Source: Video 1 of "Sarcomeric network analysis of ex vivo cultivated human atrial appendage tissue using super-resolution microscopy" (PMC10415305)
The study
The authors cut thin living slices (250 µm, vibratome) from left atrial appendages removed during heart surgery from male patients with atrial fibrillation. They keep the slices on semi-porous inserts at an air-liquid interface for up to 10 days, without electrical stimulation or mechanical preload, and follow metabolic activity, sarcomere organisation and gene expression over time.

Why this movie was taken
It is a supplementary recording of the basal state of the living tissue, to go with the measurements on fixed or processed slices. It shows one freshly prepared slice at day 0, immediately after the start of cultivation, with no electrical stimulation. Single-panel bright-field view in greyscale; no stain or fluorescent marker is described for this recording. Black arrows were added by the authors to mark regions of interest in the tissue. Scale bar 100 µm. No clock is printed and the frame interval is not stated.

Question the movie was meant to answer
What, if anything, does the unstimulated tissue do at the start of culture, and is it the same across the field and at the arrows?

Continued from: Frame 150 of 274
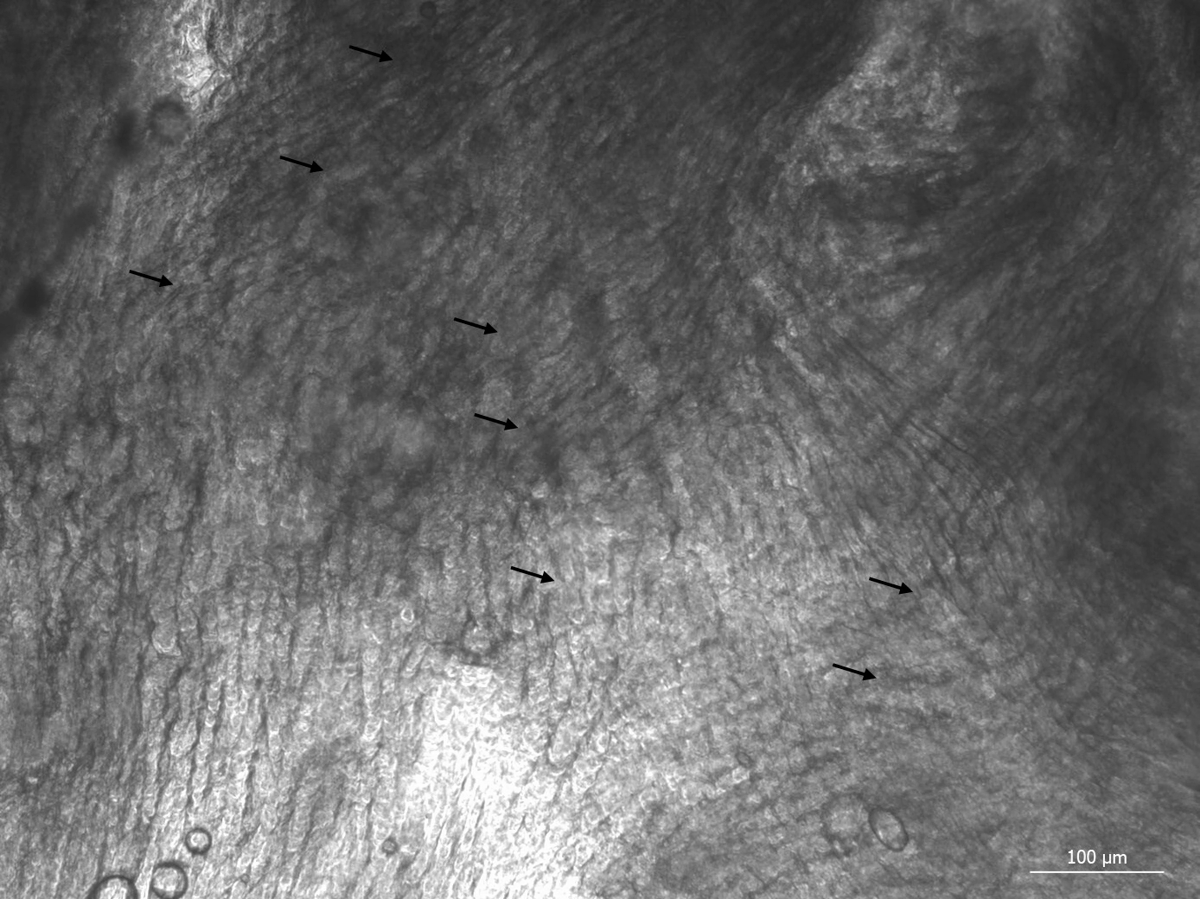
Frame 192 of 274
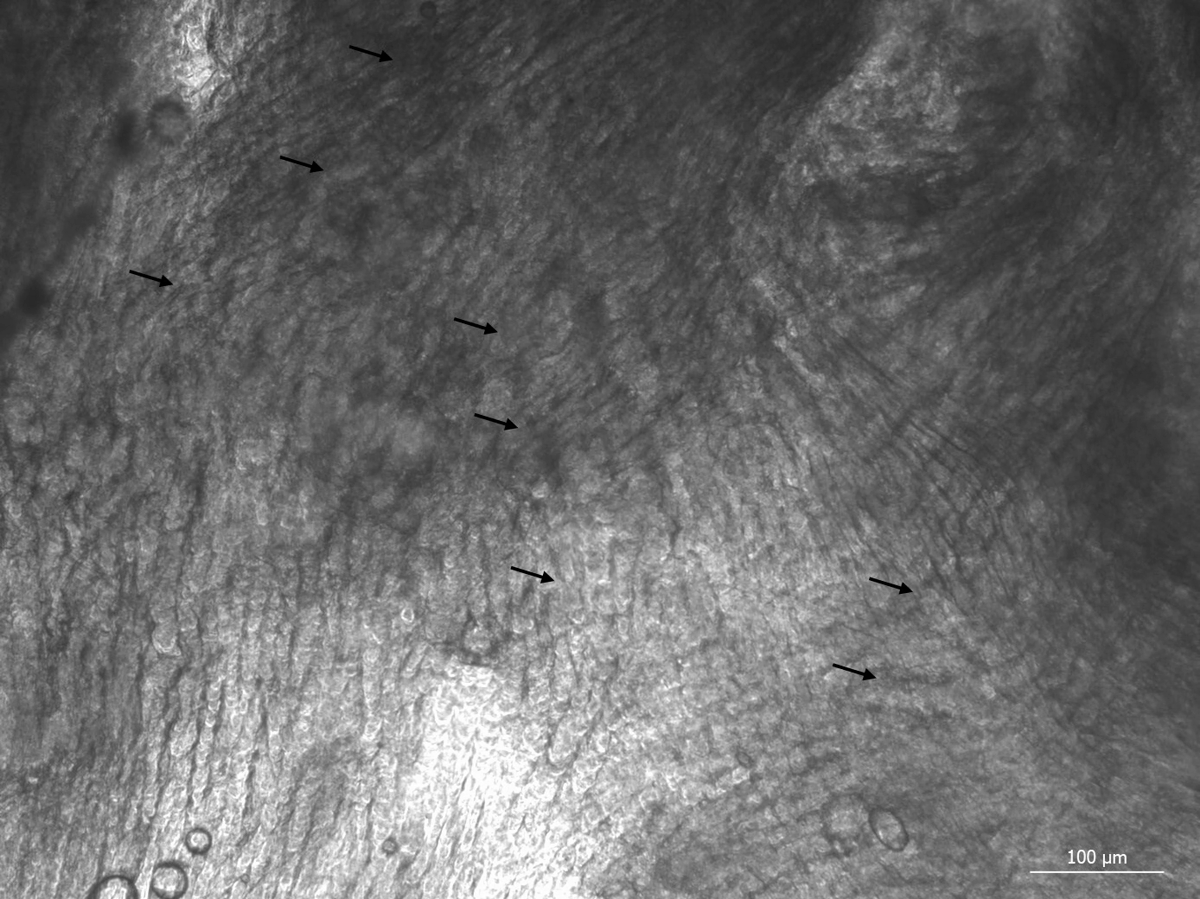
The fanning patch loses strength. Its excursions fall to about half their earlier size and its beats spread out, to 10 to 16 frames apart, between frames 150 and 192. Several causes would fit: stores that refill more slowly, fewer cells firing together so that their pulls no longer add, or ATP and ion gradients running down in injured cells. The movie does not separate them.

The weakening is local. The central bundle keeps cycling, with its broad lower part beating strongly and regularly at about 7 to 8 frames from around frame 170, and the oblique strand continues at 10 to 12 frames. Waves of contraction again run along the middle of the oblique strand toward the third arrow. A field-wide change in temperature, oxygen or focus should have dimmed all three together, so the decline probably belongs to the cells of that patch. Strands outside the groups show no contracture or lasting shift.

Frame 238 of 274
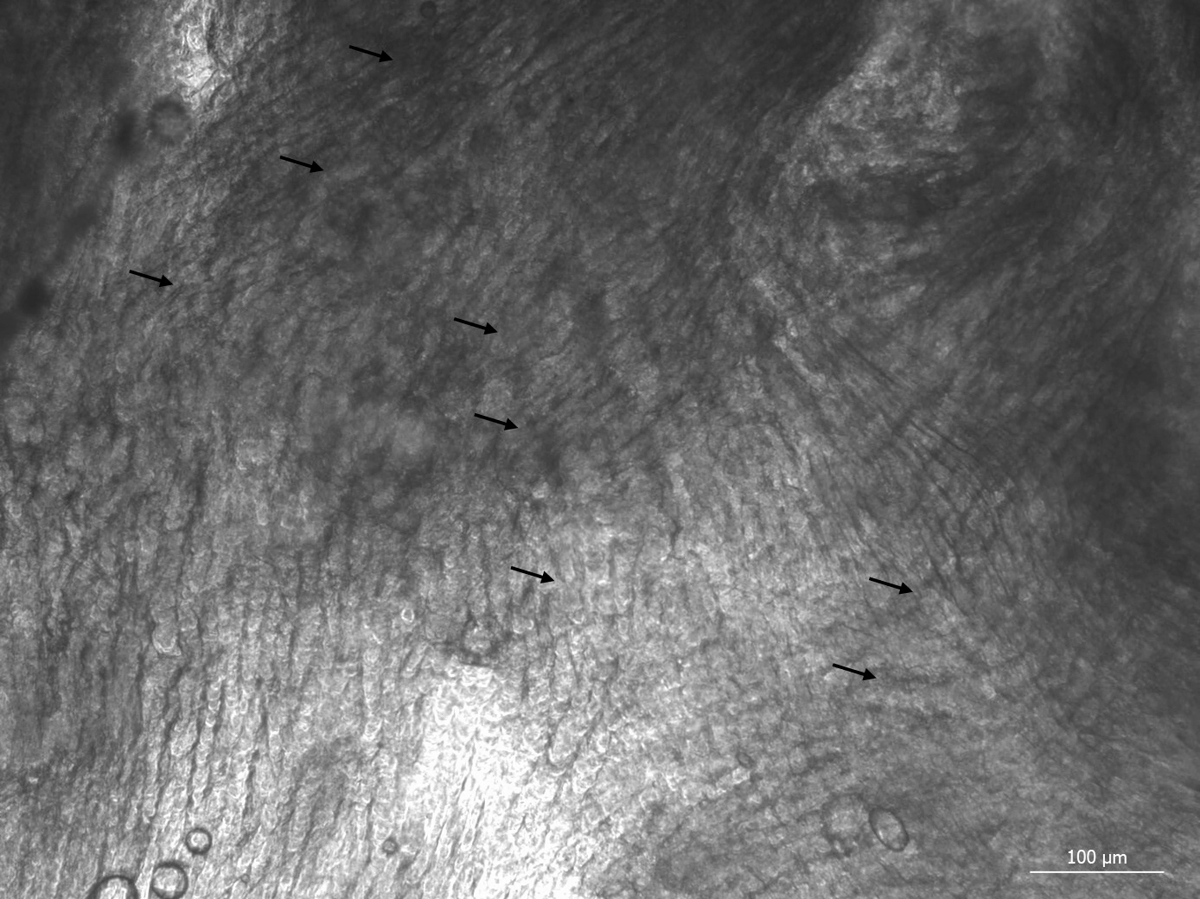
The fanning patch stays weak and irregular, with cycles near frames 201, 217, 229 and 236 and excursions that seldom exceed a quarter of a micrometre. The central bundle divides further: its broad lower part beats strongly until about frame 212 and then quietens, while cells nearer the sixth arrow continue with larger swings, up to about half a micrometre. The oblique strand keeps its pace of about 12 frames.

Active groups thus gain and lose strength independently, and even parts of one bundle do. That pattern fits cells with separate calcium-release clocks that sometimes fall into step, so that their pulls add, and sometimes cancel. It fits poorly with a single pacemaker site feeding a conducting sheet. Changes in recruitment and in the force of each cell cannot be told apart here, because displacement of a strand sums both.

The size of the movements also reflects the load: active myocytes pull on collagen and on quiet neighbours, so the twitch of each cell may be larger than the strand shows.

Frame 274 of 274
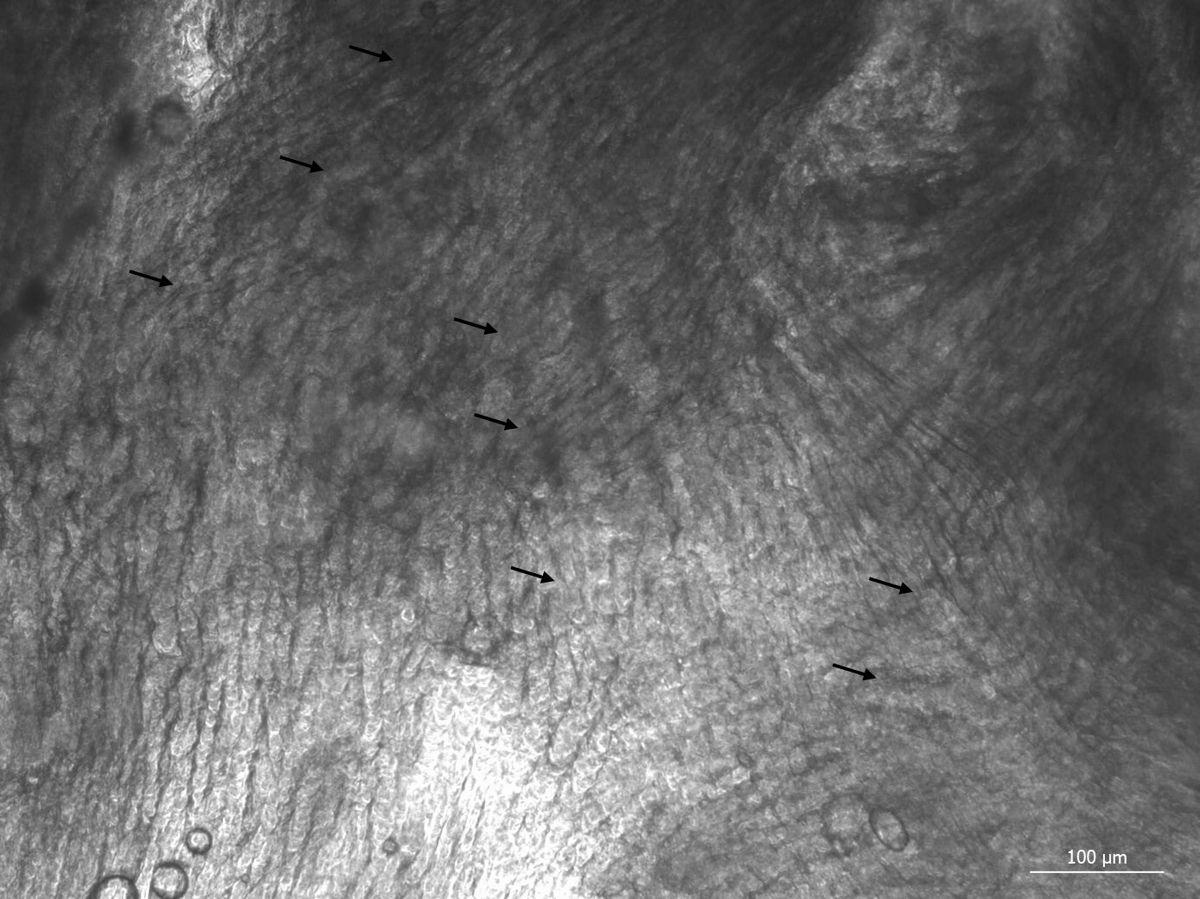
The recording ends with all three groups still contracting. The fanning patch has partly recovered, with beats 9 to 10 frames apart and excursions of about 0.3 to 0.4 µm. The lower central bundle beats strongly again, and the oblique strand moves by as much as half a micrometre. Recovery of the patch argues that its earlier weakness was a reversible fall in release or in synchrony, not cell death. The abrupt whole-image change at frame 250 is a video-coding step and not a beat.

For the movie's question, the unstimulated slice is mechanically active from the start of culture, and unevenly so. Myocytes beside the arrows twitch repeatedly by fractions of a micrometre, each group at its own rhythm, while most of the field stays still. The movie shows that these cells can cycle their cross-bridges without pacing. It does not show whether local action potentials, spontaneous calcium release or injury drives them, nor whether the still cells are resting or dead.

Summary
Atrial working myocytes normally contract when an impulse reaches them through gap junctions. This slice has lost its sinus node input, nerves, blood flow and stretch, yet parts of it contract throughout the recording. Three separate groups of myocytes twitch: a narrow oblique strand beside the first three arrows (about 375 µm long and 30 to 40 µm wide), a bundle beside the central arrows that broadens from about 30 µm, and a patch roughly 150 µm across in the fanning region beside the last two arrows. Their excursions are about 0.3 to 0.8 µm, while strands elsewhere move by about a tenth of a micrometre or less. The rhythms differ: about 12 frames per cycle in much of the oblique strand, 9 to 10 in the upper central bundle, about 7 in its lower part and about 8 in the fanning patch (real time unknown). The fanning patch beats hardest around frames 60 to 150, weakens to about half, then partly recovers. Its resting position also creeps about 0.7 µm away from the curved boundary, a small local shift on top of a uniform sideways drift of the whole slice. The flicker in the kymograph beside that patch follows these beats, so it reports contraction. No beat or contracture involves the whole field.

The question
The movie answers it. Unstimulated tissue contracts spontaneously at the start of culture, and not equally across the field: activity lies beside or just ahead of the arrows, which the authors' legend says mark contracting cardiomyocytes. The fanning patch shows no timing relation to the other two groups beyond chance, so no common impulse drives all three; its own two arrowed sites move as one. The movements are too small to see by comparing still frames by eye. In another study, some human atrial slices also contracted before pacing began (PMC9985600). The movie does not show what triggers these twitches, and stillness elsewhere does not separate resting cells from dead ones.

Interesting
First, the middle of the oblique strand carries waves of contraction at about 5 to 6 µm per frame that cross some 40 µm and stop. With a cycle of about 9 frames, speed times interval is about 50 µm, a number that needs no clock. In rat hearts with permeabilised, calcium-overloaded myocytes, "agonal" calcium waves ran at 118 µm/s about 131 times a minute, asynchronously and without entering neighbouring cells (PMC9842683), which gives about 54 µm. The match makes calcium waves in overloaded, perhaps cut-damaged, cells a serious possibility, but leaky stores in fibrillating atria could do the same (PMC8616167). My confidence in waves is moderate, in injury low; a calcium indicator with a membrane-integrity dye and a pacing test would decide, because the agonal cells did not respond to stimulation.

Second, groups a few hundred micrometres apart ignore each other. Changes of fibre direction, collagen or lost gap junctions could isolate them, or the active cells may be too few to excite their neighbours. Optical mapping during pacing, with connexin-43 and connexin-40 staining, would test this.

Third, many rounded or crescent-shaped outlines, roughly 10 to 15 µm across, line the parallel strands, and ring-shaped bodies about 20 to 35 µm wide lie near them. The first could be myocytes rounded by cutting or other cells, the second adipocytes, lipid droplets or air bubbles. My confidence in any identity is low; viability, troponin and perilipin staining would separate them, and dead surface myocytes would help explain why much of the field stays still.

